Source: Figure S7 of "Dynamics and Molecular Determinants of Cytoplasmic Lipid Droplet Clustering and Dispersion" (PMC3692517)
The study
The authors use HEK293 cells stably expressing perilipin family proteins, which bind the surface of cytoplasmic lipid droplets, to test what controls where the droplets sit in the cell and how they are transported. Isoproterenol is used to activate adenylate cyclase through β-adrenergic receptors.

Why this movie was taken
It is part of the work on microtubules and motor proteins, and was made to follow single droplets in a living cell. A cell stably expressing GFP-Plin1 (perilipin-1, coating the droplets; presumably the green channel) is filmed about 30 min after isoproterenol was added. The paper does not say what the red channel shows. Single panel. The printed clock runs from 0 to about 1 min 59 s over 240 frames, so about 0.5 s per frame; clock zero is the start of the clip, not the addition of the drug. The scale bar in the frames is labelled 10 µm, whereas the caption says 2 µm; this mismatch is unresolved.

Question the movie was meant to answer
How, if at all, do individual GFP-Plin1-coated droplets move at this time after isoproterenol?

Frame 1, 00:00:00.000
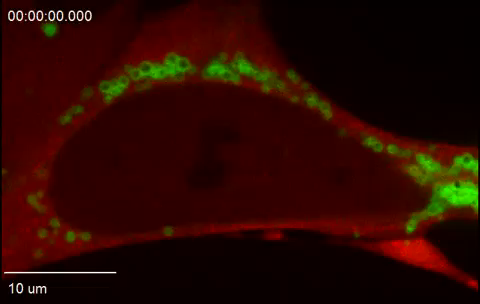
This HEK293 cell stores neutral lipid in cytoplasmic droplets, each an oily core bounded by a phospholipid monolayer to which perilipin-1 binds. GFP-Plin1 therefore outlines the larger droplets as rings around unlabelled cores. The second, unidentified label fills the cytoplasm and is weaker in the large oval nucleus, whose darker patches are probably nucleoli.

Isoproterenol acts through β-adrenergic receptors and adenylate cyclase to raise cAMP and activate PKA. In fat cells, PKA phosphorylates perilipin-1, which opens the droplets to lipases, and prolonged stimulation can disperse clustered droplets. Dispersal could depend on motors hauling droplets along microtubules, on loss of adhesion between droplets, or on both. Following single droplets should show whether they make directed runs, jiggle in place or stay tethered.

About 30 min into the drug, most droplets are still grouped. They line one side of the nucleus in chains and clumps and pack most densely in the narrow cytoplasm at one nuclear pole, while a few lie singly or in small groups around the opposite pole. Dispersal is thus absent or incomplete here, although without a pre-drug frame I can't say whether the scattered droplets broke away from clusters. The nucleus leaves only a thin cytoplasmic corridor along its flanks, which may itself confine droplets. Motion cannot be judged yet.

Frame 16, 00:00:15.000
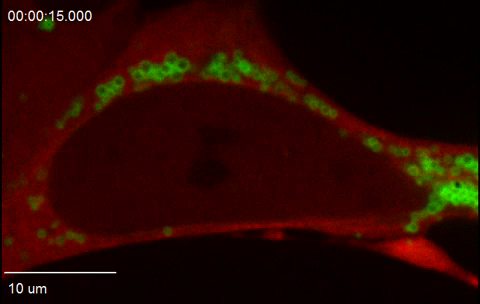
The droplets are mobile, and one already changes group. A faint droplet or pair starts just beyond the small clump over the nucleus, drifts toward the sparse pole and joins the elongated pair there by about 7 s. Most of its 1.5 µm or so (printed scale) is covered between 4 and 6 s, at roughly 0.5 µm/s, which a brief motor pull could give, although a slack tether or a jostle could too. Otherwise the droplets jostle locally. The two large clumps and the densest mass at the crowded pole keep their places, with neighbours shifting by about a droplet width or less. The string hanging from that mass stays attached, and the lone droplet in the thin corridor hardly moves. This looks like confinement by neighbours or tethers, probably agitated by thermal and cytoskeletal forces.

The small clump itself edges toward the sparse pole only in the last second or so, and the few droplets at that pole change their arrangement. At the crowded pole, several small droplets become separately visible near the cell edge by about 12 s. They may be leaving the cluster, but entry into the focal plane would look the same. PKA-driven release cannot be inferred from these short shifts.

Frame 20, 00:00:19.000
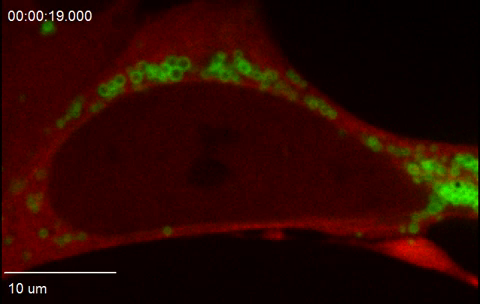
The droplets loosen locally within their clusters, but no cluster breaks up and no droplet makes a sustained run. In the clump toward the sparse pole, the droplet at its lower end parts from its neighbours within the first second or so and stays close to the nucleus, while the rest shifts slightly toward the larger clump. That reverses this clump's earlier drift, which favours back-and-forth agitation over steady motor hauling, though brief opposing motor pulls could do the same.

In the larger clump, a ring-shaped droplet at the near end becomes distinct from the main mass by 19 s, with a narrow gap between them. Contacts between droplets therefore seem to be weak and changeable, although slight tilting through the focal plane could also open such gaps. PKA phosphorylation of perilipin-1 may weaken adhesion, but nothing here tests that. The lone droplet in the thin corridor still holds its place, as would be expected if it is tethered or wedged.

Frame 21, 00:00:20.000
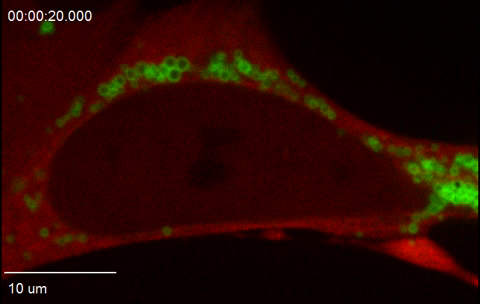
The droplets keep rearranging within about a droplet width, and the crowded-pole mass and its string hold their layout through this second. The clearest change is at the near end of the larger clump over the nucleus. Ring-shaped droplets there shift toward the neighbouring smaller clump and nearly close the space between the two groups. Droplets at this edge can therefore approach a new neighbour as well as part from an old one, so the gap noted at 19 s need not have been a step toward dispersal. Contacts probably form and loosen repeatedly, although droplets moving through the focal plane could contribute.

At the sparse pole, a small compact group opens into a V, showing local freedom where crowding is lower. A motor-driven droplet can travel about a micrometre in a second, so a brief pull could produce such a shift. One step cannot separate that from thermal or cytoskeletal agitation.

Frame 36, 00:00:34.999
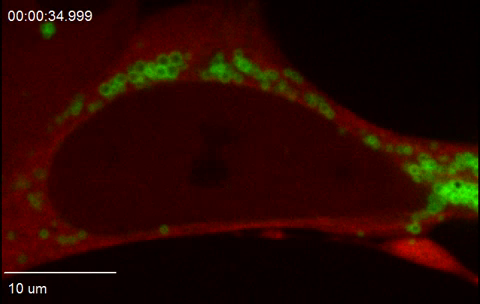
The droplets are still exchanging positions with near neighbours rather than dispersing; over these 15 s I see no sustained run. The approach between the two clumps over the nucleus lasts. A small ring bridges them at about 20–22 s, a hairline gap shows at 24–26 s, and ring-shaped droplets of the two groups are touching again from about 28 s to 35 s. Meanwhile the rings inside the larger clump repack. Contacts therefore loosen and re-form within a second or two without the groups moving apart, as expected if adhesion is weak but crowding keeps neighbours close.

At the sparse pole, the V brightens and fades while keeping roughly its shape and place, which suggests movement through the focal plane more than rearrangement; single droplets around it shift by only a few tenths of a micrometre (printed scale).

At the crowded pole, the mass and its string remain attached, but a small droplet becomes distinct in the row leading into the mass by about 32 s. It could be local separation or entry into the focal plane. The lone corridor droplet creeps about 0.2 µm, as expected for a wedged or tethered droplet. Confinement probably dominates here, although brief opposing motor pulls remain possible.

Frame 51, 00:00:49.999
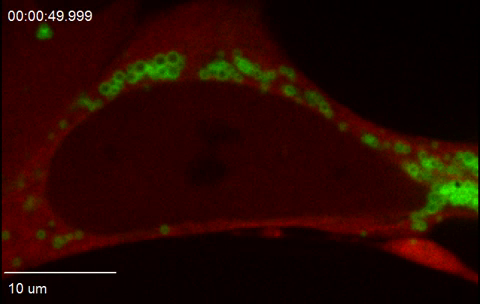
The droplets are still rearranging their contacts within confined groups, and no droplet makes a long run. The clearest change is in the clump toward the sparse pole. Two small droplets at its lower end, already faint before, sharpen at about 38 s, probably as they come into focus. The inner one then loses its bridge to the clump by about 42 s as the rest moves the other way, and by 48–50 s that rest has met the droplet beside the nucleus, so one clump loses and gains contacts within seconds. The two larger groups over the nucleus do the same: a narrow gap opens between them at about 40 s and is closed again by 50 s. Weak adhesion plus agitation probably suffices, although motors pulling in opposite directions could also contribute.

At the sparse pole, several separate droplets shift 0.4–0.5 µm away from the nucleus (by the printed scale), mostly by about 45 s, while the nuclear edge advances about 0.2 µm the same way. The nucleus thus accounts for part of this shared drift; local cytoplasmic flow or a common cytoskeletal pull could supply the rest.

At the crowded pole, the string's end droplet draws closer to the mass at 48–50 s and seems to gain a partner. The dense mass and corridor droplet hold their places.

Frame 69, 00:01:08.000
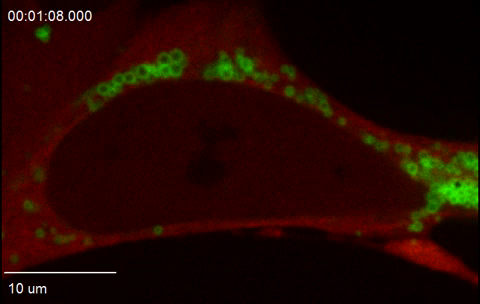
One droplet now runs out and back at motor-like speed while the rest reshuffle. The lone droplet between the flank group and the row leading into the crowded pole sits nearly still until about 59 s, then moves about 1.2 µm (printed scale) toward the row by 62 s. It reverses and covers about 2 µm in the next 2 s, roughly 1 µm/s, reaching the flank group, whose end droplet brightens as it arrives at 65 s. By 67–68 s it stands apart again. A fast, straight run with an abrupt reversal fits opposing microtubule motors better than diffusion. In COS1 cells kinesin-1 and dynein are both needed for normal droplet movement along microtubules [PMC4976208].

At the sparse pole, the droplet at the corridor end of the loose group moves about 1 µm into the mouth of the thin corridor between 61 and 64 s. Along the chain over the nucleus, loose droplets at its sparse-pole end have closed up against the ring-shaped members by about 59 s, and the row stays nearly continuous. The two small droplets strung beyond it fade in place by 68 s, probably by leaving the focal plane.

Both droplets in the thin corridor creep toward the sparse pole, about 0.6 and 0.4 µm, far slower than typical motor transport, so cytoplasmic flow or slow cytoskeletal drag is likelier. The dense mass keeps its place.

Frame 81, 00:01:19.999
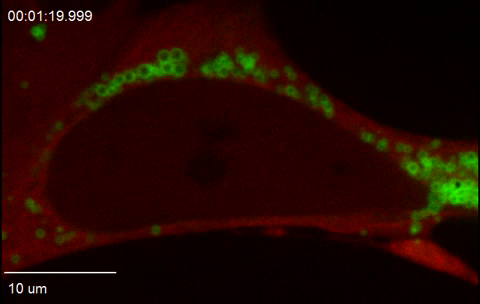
Two small droplets now travel and attach to a group, so droplets gather as well as part. From about 72 s, a small droplet comes into view in the cytoplasm outside the chain over the nucleus. It moves about 1.6 µm (printed scale) toward the chain in 3 s, at 0.5–0.8 µm/s, and stops against it by about 76 s, where it stays. It appears without a clear path before 72 s, so it may have risen into focus first. On the other side, the lone droplet beyond the flank group hovers until 69 s and is gone at 70 s, just as the group's end droplet brightens, as it also did at 65 s. Rejoining is therefore likelier than loss of focus, and needs a hop of about 1.2 µm in a second. Short motor runs fit both arrivals, with contact between droplets then holding them.

In the row leading into the crowded pole, two touching droplets part from about 74 s and stay separate, a gap of well under a droplet width.

In the thin corridor, the smaller droplet now creeps about 0.4 µm toward the crowded pole, while the larger one edges toward the sparse pole, so one shared flow does not explain both. Faint droplets appear along the sparse-pole nuclear edge by 80 s, probably from another focal plane. The dense mass stays put.

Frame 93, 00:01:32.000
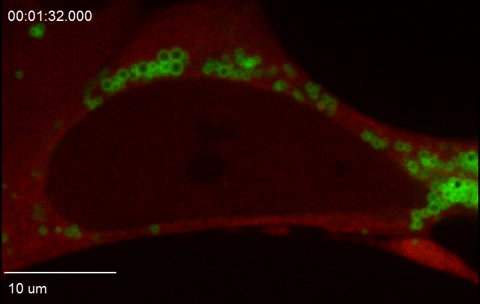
Contacts are again being made and lost within confined groups, without net dispersal. In the row leading into the crowded pole, the two droplets that parted at about 74 s come back together by about 86–92 s, so that gap was a reversible separation. The string below the dense mass stays attached. Between the larger groups, a pair beside the nucleus opens by 92 s. At the chain's sparse-pole end, the loose droplets open a gap from the ring-shaped members from about 86 s, while the small droplet that docked there earlier stays at the chain's side.

In the broad cytoplasm away from the nucleus, a lone droplet shifts about 1 µm (printed scale) in 12 s while the nearby clump moves much less. Most of this comes in one step between 82 and 84 s, at about 0.3 µm/s, followed by slow wandering. Intermittent pulling fits that pattern, though hindered diffusion or a jostle remains possible.

At the sparse pole, the loose droplets by the nucleus draw into a compact group, while others nearby fade in place, probably leaving the focal plane.

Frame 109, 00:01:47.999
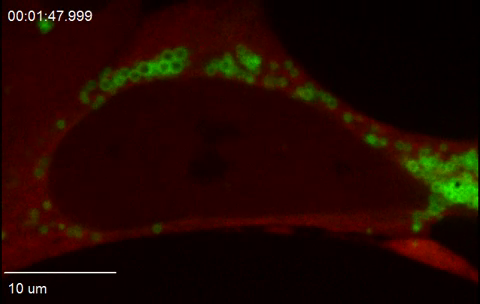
A pair of droplets now breaks away from the flank group and travels together. It detaches at about 93–94 s and moves about 1.9 µm (printed scale) along the narrow cytoplasm toward the crowded pole by 102 s, at a fairly even 0.2–0.25 µm/s. At 103 s the smaller member separates ahead, while the larger reverses and draws back about 0.8 µm by 108 s. Persistence followed by reversal fits opposing microtubule motors, the pair perhaps acting as one cargo until they pull apart; diffusion channelled by the thin cytoplasm remains possible.

In the broad cytoplasm, the lone droplet that had been wandering is found about 1.9 µm away one second later, at 94 s. If it is the same droplet, which seems likely as its old place is empty, this is the fastest movement so far.

The chain over the nucleus also opens. Between 97 and 100 s a gap divides its ring-shaped droplets, and by 101–102 s a ring again spans it, so even the larger droplets part and rejoin, although that ring may also have dipped out of focus. The opened pair beside the nucleus regroups, one droplet joining the flank group by about 100 s. Faint droplets along the sparse-pole nuclear edge sharpen nearly in place. The dense mass and its string hold, so local escape is not yet dispersal.

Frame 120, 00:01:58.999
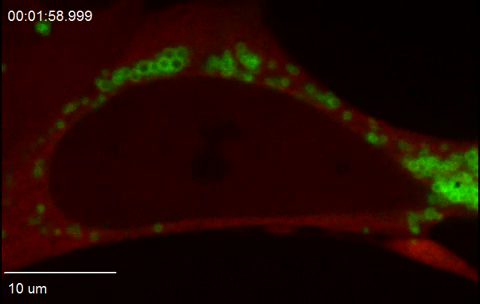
Two groups now show motor-like movement. Near the crowded pole, a faint small droplet along the cell edge moves about 4 µm (printed scale) toward that pole between 110 and 115 s, then returns about 2.6 µm by 118 s, at roughly 0.9 µm/s each way. It passes a second faint droplet, so the two could exchange identities there, but the outward and return legs beyond that point, about 2 µm each, are clear. Opposing motors on a microtubule fit this fast reversal best.

Until about 1:55 the droplets at the sparse-pole end of the chain over the nucleus stay in place. By 1:59 they have strung out along the nuclear edge, the leading one about 2 µm away. At roughly 0.5 µm/s in a steady direction, this also suits a microtubule motor run, if it is the same droplet throughout.

The string, attached until now, shows a gap from the dense mass in the last seconds, though tilting out of focus could mimic detachment. The dense mass holds. Over this clip, most droplets jostle within clusters, with occasional short runs and reversals. The role of isoproterenol remains untested without a pre-drug comparison.

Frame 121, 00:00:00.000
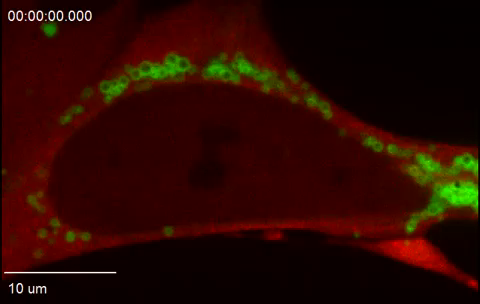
The clock has returned to zero because the clip has restarted, so nothing in the cell reversed. Setting the opening against the last frame instead gives the net effect of two minutes, which is reshuffling within much the same layout. The dense mass stays at the crowded pole and the chains still line the same flank of the nucleus.

Over the chain, the two clumps that began separate end as one nearly continuous row, with single droplets strung toward the sparse pole, so droplets gather in one place while they spread in another. The string that began joined to the mass ends apart from it. The two thin-corridor droplets end roughly 1 µm (printed scale) from their starting places, in opposite directions, which the cell's smaller overall shift cannot explain.

Weak, reversible contacts, crowding and occasional motor pulls probably account for this. Both labels are dimmer at the end, probably from bleaching or focus drift, so the fading is not evidence of perilipin-1 loss.

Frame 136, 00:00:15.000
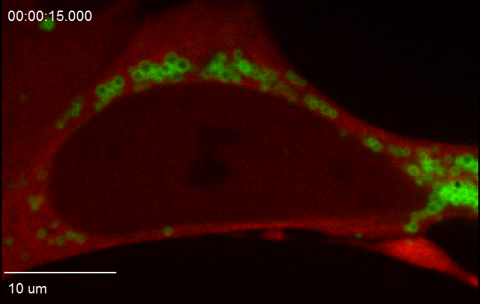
This is the opening 15 s replayed, so the same droplets repeat the same movements and add no independent evidence. Read again, they rearrange mainly within their groups, apart from the faint droplet that leaves the side of the small clump and joins the pair beyond it by about 7 s.

Some of the movement spreads droplets along the narrow cytoplasm beside the nucleus. In the last second or so the small clump edges about half a micrometre (printed scale) toward the sparse pole, slightly opening its gap from the larger clump. The pair beyond it, with its new member, stretches in the same direction, while the flank group lengthens a little toward the crowded pole. Opposite shifts on the two sides argue against whole-cell drift as the only cause; crowding plus brief motor or cytoskeletal pulls could produce them, with the thin cytoplasm favouring movement along its length.

The dense mass and its string hold. Small droplets become distinct near the crowded-pole edge by 12 s with no traceable path from the cluster, so entry into focus remains as likely as release.

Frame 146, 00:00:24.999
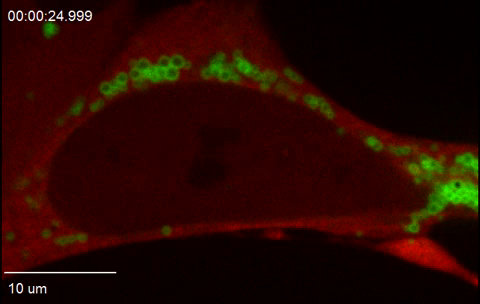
This is still the replay, so it adds detail rather than independent evidence: droplets exchange neighbours within their groups, with no sustained run. In the small clump toward the sparse pole, the lower droplet parts by about 17 s and remains beside the nucleus. The rest moves roughly 0.4 µm (printed scale) toward the larger clump, whose near-end rings come to meet it by about 20 s. The two groups are still nearly touching at 25 s, so this approach lasts several seconds. Its net speed, below 0.1 µm/s, suits agitation or slow cytoskeletal drag better than an uninterrupted motor run.

Inside the larger clump, the rings repack, showing that its droplets can slide past each other without breaking away. The dense mass and its string hold.

At the sparse pole, the V-shaped group fades almost in place by 25 s, as movement out of the focal plane would produce. A small ring beside the dense mass also fades without a visible departure.

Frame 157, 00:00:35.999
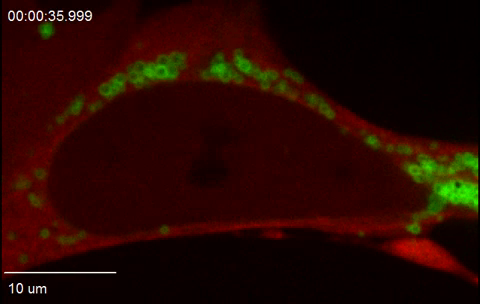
This is still replay, so it refines the earlier reading: the droplets keep exchanging contacts within their groups, and none makes a run. The nucleus suggests that part of the change is depth. One of its dark patches, probably a nucleolus, fades by 36 s while a faint one shows nearer the crowded pole, so the focal plane has probably shifted relative to the cell. The rings of the larger clump blur in the last 2 s, so their apparent crowding at 35–36 s may be partly defocus. Likewise, the V-shaped group at the sparse pole brightens again nearly in place by about 32 s. The small clump's near ring still touches the larger clump, so that contact has now lasted about 8 s.

The string dims and thins where it meets the dense mass from about 32 s, while its end droplet stays sharp. Tilting out of focus is the simplest reading, though loosening there cannot be excluded yet. The two thin-corridor droplets creep about 0.2 and 0.1 µm (printed scale) in opposite directions, which focus alone cannot explain and which fits local cytoskeletal drag or confined diffusion.

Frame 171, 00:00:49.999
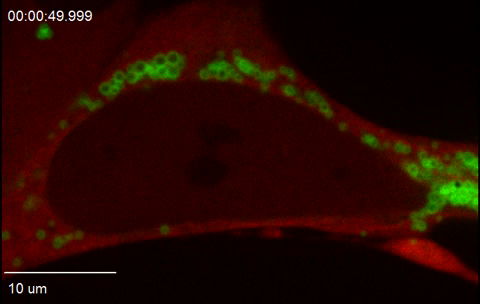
This is still replay, and it helps separate depth from real movement: the droplets mostly exchange contacts while the cell settles at a slightly different focal level. Rings in the larger clump sharpen again from about 42 s, as do single droplets on the flank, nearly in place. The string's dim stretch also resolves into rings joining the dense mass by 50 s, so its fading was probably defocus rather than loosening.

Near the sparse pole, the loose part of the small clump moves about 0.8 µm (printed scale) toward the droplet beside the nucleus by 48–50 s, parting from the inner of the two small droplets left behind. Opposing shifts within this group need local forces, either agitation or brief motor pulls. The gap between the two larger groups at 40 s also closes by 50 s.

The nucleus shifts roughly 0.2 µm toward the sparse pole, explaining part of the shared droplet drift there, and its droplet-lined edge also moves outward by a similar amount, so the nucleus itself may nudge the chain. The string's end droplet moves toward the mass, against the polar shift, so its approach is local.

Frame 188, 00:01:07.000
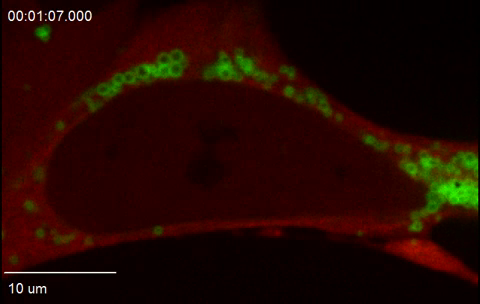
This is still replay, and it confirms two-way movement. The lone droplet beyond the flank group can be followed second by second: outward to 62 s, back to the group by 65 s, then apart again by 67 s. Its position shifts by about 1.2 µm (printed scale) between 63 and 64 s, toward the group, and its steps before 59 s are only a few tenths of a micrometre. Such an abrupt change from hovering to a fast run, with no matching movement of the groups on either side, argues for a motor engaging rather than for flow, and the narrow cytoplasm may hold the microtubules it follows.

At the sparse pole, the droplet at the corridor end of the loose group stays with its neighbours until about 61 s, then moves roughly 1 µm into the mouth of the thin corridor by 64 s and stops. Meanwhile the larger corridor droplet ends about 0.6 µm closer to it. The approach of these two rules out whole-cell drift or one shared flow as the full explanation; local cytoskeletal drag, hindered diffusion or brief opposing motor pulls fit better.

Beyond the chain, the outer of the two small droplets is lost by 67 s while the nearer is still distinct, as staggered loss of focus would give. The dense mass holds, with the string attached.

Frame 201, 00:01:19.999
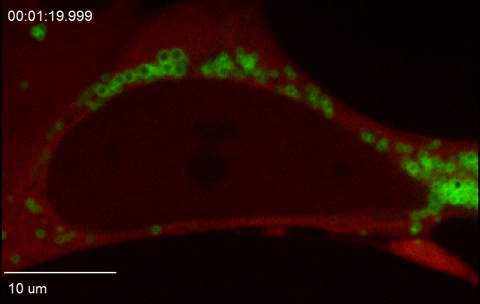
This replay shows that some droplet movement may be carried by the structure around it. The small thin-corridor droplet creeps steadily, about 0.4 µm (printed scale) in 13 s, toward the crowded pole. The tip of the strongly labelled process beside the corridor and the tiny droplet within that process shift about as far in the same direction, while the dense mass barely moves. The process is either part of this cell or a neighbour, and the small droplet may lie in it or be dragged with it, so its creep need not be independent transport.

Other movements here are faster and belong to single droplets. The lone droplet beyond the flank group disappears at 70 s as the group's end droplet brightens, which fits an abrupt return at about 1.2 µm/s. The small droplet that approaches the chain over the nucleus at 72–76 s moves while the chain's rings stay in place, so it is not carried by the chain.

Along the nuclear edge toward the sparse pole, a droplet fades and reappears nearly in place by 80 s, which fits focal movement. In the row leading into the crowded pole, the pair's separation from 74 s remains a genuine local loosening.

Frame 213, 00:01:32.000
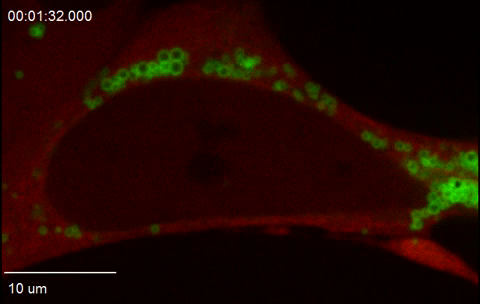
This is still replay, and it separates brief steps from slow drift. In the broad cytoplasm, most of the lone droplet's 1 µm shift (printed scale) falls between 82 and 84 s, at roughly 0.3 µm/s. At the sparse pole, the droplets nearest the corridor regroup over about the same time, in a different direction, so whole-cell drift cannot explain both. Short motor pulls between pauses would fit, though a slack tether or a jostle could do the same.

The loose droplets at the chain's end part from its ring-shaped members by about 86–88 s, a real local loosening. Their outer members then fade as rings in the chain and dense mass sharpen at 92 s, so focus accounts for part of the thinning, and probably part of the string's apparent changes. The small droplet that docked on the chain remains beside it throughout, so a new contact can last at least 15 s.

The small corridor droplet and the process beside it nearly stop together, which is consistent with the shared drag I proposed.

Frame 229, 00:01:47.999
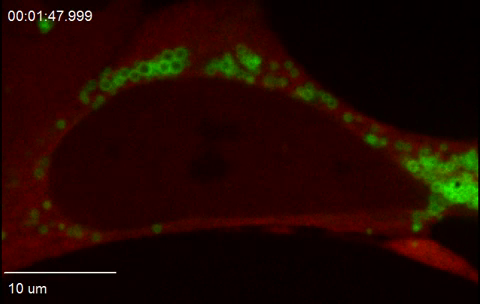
This is still replay, and a second small droplet near the flank pair is a strong candidate for motor transport. At about 102 s a faint droplet appears above the row leading into the crowded pole, and by 108 s it has moved some 2.2 µm (printed scale) along the cell edge toward the sparse pole, averaging nearly 0.4 µm/s. It passes the smaller member of the flank pair, newly separated, at 103–105 s, so which of the two continues is uncertain. Either way, small droplets move in opposite directions through the same narrow cytoplasm within seconds, which shared flow cannot do and opposing motors can, though which motors cannot be seen.

The larger flank droplet advances until 102 s without a clear pause and turns back as its partner leaves. The timing hints that the partner, or the motors acting on it, had been doing the pulling.

The small thin-corridor droplet sits nearly still until about 105 s, then steps about 0.4 µm toward the crowded pole while the process beside it and its tiny droplet stay put. That weakens the shared drag I proposed: at least this step is independent, perhaps a brief pull or a slipping tether. The dense mass and string hold, so these are individual excursions, not dispersal.

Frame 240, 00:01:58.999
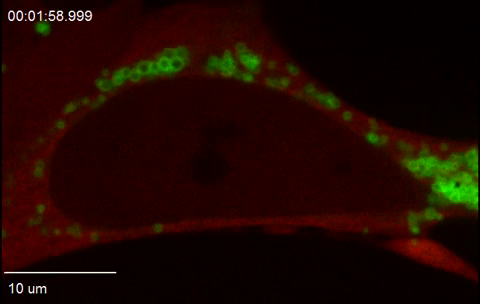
This is still replay, but the clip's last seconds hold its best evidence for motor transport. The faint droplet along the cell edge near the crowded pole turns at about 110 s, crosses some 4 µm (printed scale) toward that pole by 115 s, and is most of the way back by 118 s. Between 113 and 117 s it is seen each second, with steps of about 0.7–1.2 µm, while its neighbours barely move. Two reversals at nearly 1 µm/s suit opposing motors, if this is one droplet.

At the sparse-pole end of the chain, droplets set off between about 115 and 117 s and string out along the nuclear edge; the leader covers some 2 µm by 119 s, roughly 0.5 µm/s. The lone droplet ahead barely moves, arguing against general flow. Several droplets leaving in single file could share one microtubule, or be linked and pulled together.

The small corridor droplet undoes most of its earlier step by about 111 s, as a loose tether would allow. The string's linking droplet dims in place while the lower part shifts about 0.4 µm, so defocus explains part of the gap from the dense mass.

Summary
Perilipin-1 coats cytoplasmic lipid droplets, whose positions depend on contacts with neighbours, crowding and cytoskeletal forces. In this cell, about 30 min into isoproterenol, most droplets remained grouped along one nuclear flank and densely packed at one nuclear pole. The droplets mainly exchanged neighbours. The two clumps over the nucleus touched, parted and joined again, a pair near the crowded pole parted at 74 s and rejoined by 86–92 s, and a gap within the chain lasted only from 97 to 100 s. Contacts are therefore probably weak and reversible, although focal shifts mimicked some separations. Brief runs punctuated this jostling: a lone flank droplet went out and back at 59–65 s, a small droplet docked on the chain at 72–76 s, a pair left the flank group at 93–102 s, and an edge droplet ran back and forth at 102–118 s. The dense mass stayed at its pole throughout, so local exchange did not become dispersal within two minutes. That is unsurprising, since dispersal takes several hours in fat cells [PMC3566132]. In another cell filmed for the first 8 min after the drug, the main cluster likewise stayed largely intact. The second pass is a replay and adds no independent evidence.

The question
The movie answers this partly. Individual droplets do move, mostly by confined jostling and slow creep, with occasional directed runs and reversals. The best examples are the lone flank droplet (2 µm back in 2 s at 62–64 s), the edge droplet (about 4 µm toward the crowded pole at 110–115 s, then 2.6 µm back by 118 s, nearly 1 µm/s) and the chain-end droplets (115–119 s, roughly 0.5 µm/s). Opposing microtubule motors could explain them, as shown for droplets in COS1 cells [PMC4976208], but microtubules and motors are not shown here. Speeds use the printed scale and would be fivefold lower with the caption's 2 µm. The nucleus would be over 30 µm long by the printed bar, which seems large, and about 7 µm by the caption, which seems small, so neither scale is secure. Without pre-drug or untreated frames, the movie cannot show what isoproterenol changed.

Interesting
1. A small edge droplet reversed twice within about 16 s while its neighbours barely moved. Kinesin and dynein on one droplet may alternate. I am fairly sure of the fast legs at 113–117 s, less sure that one droplet made the whole journey, because it passes another. Faster imaging with labelled microtubules, then nocodazole or motor inhibition, would test this.

2. Droplets at cluster edges part and rejoin within seconds, while the dense mass holds and newly docked droplets can stay for many seconds. Adhesion may be weak, with crowding restraining the interior. I am fairly sure of reversible separation, unsure of its cause. Optical tweezers could measure contact strength, comparing wild-type with PKA-site-mutant perilipin-1, with and without the drug.

3. Two droplets left the flank group together, and the larger turned back when the smaller broke away at 103 s. One droplet may tow another through their contact, and the chain-end droplets leaving in single file may do the same. My confidence is moderate for the movement, low for towing. Fast volumetric imaging with motors labelled on individual droplets would help.

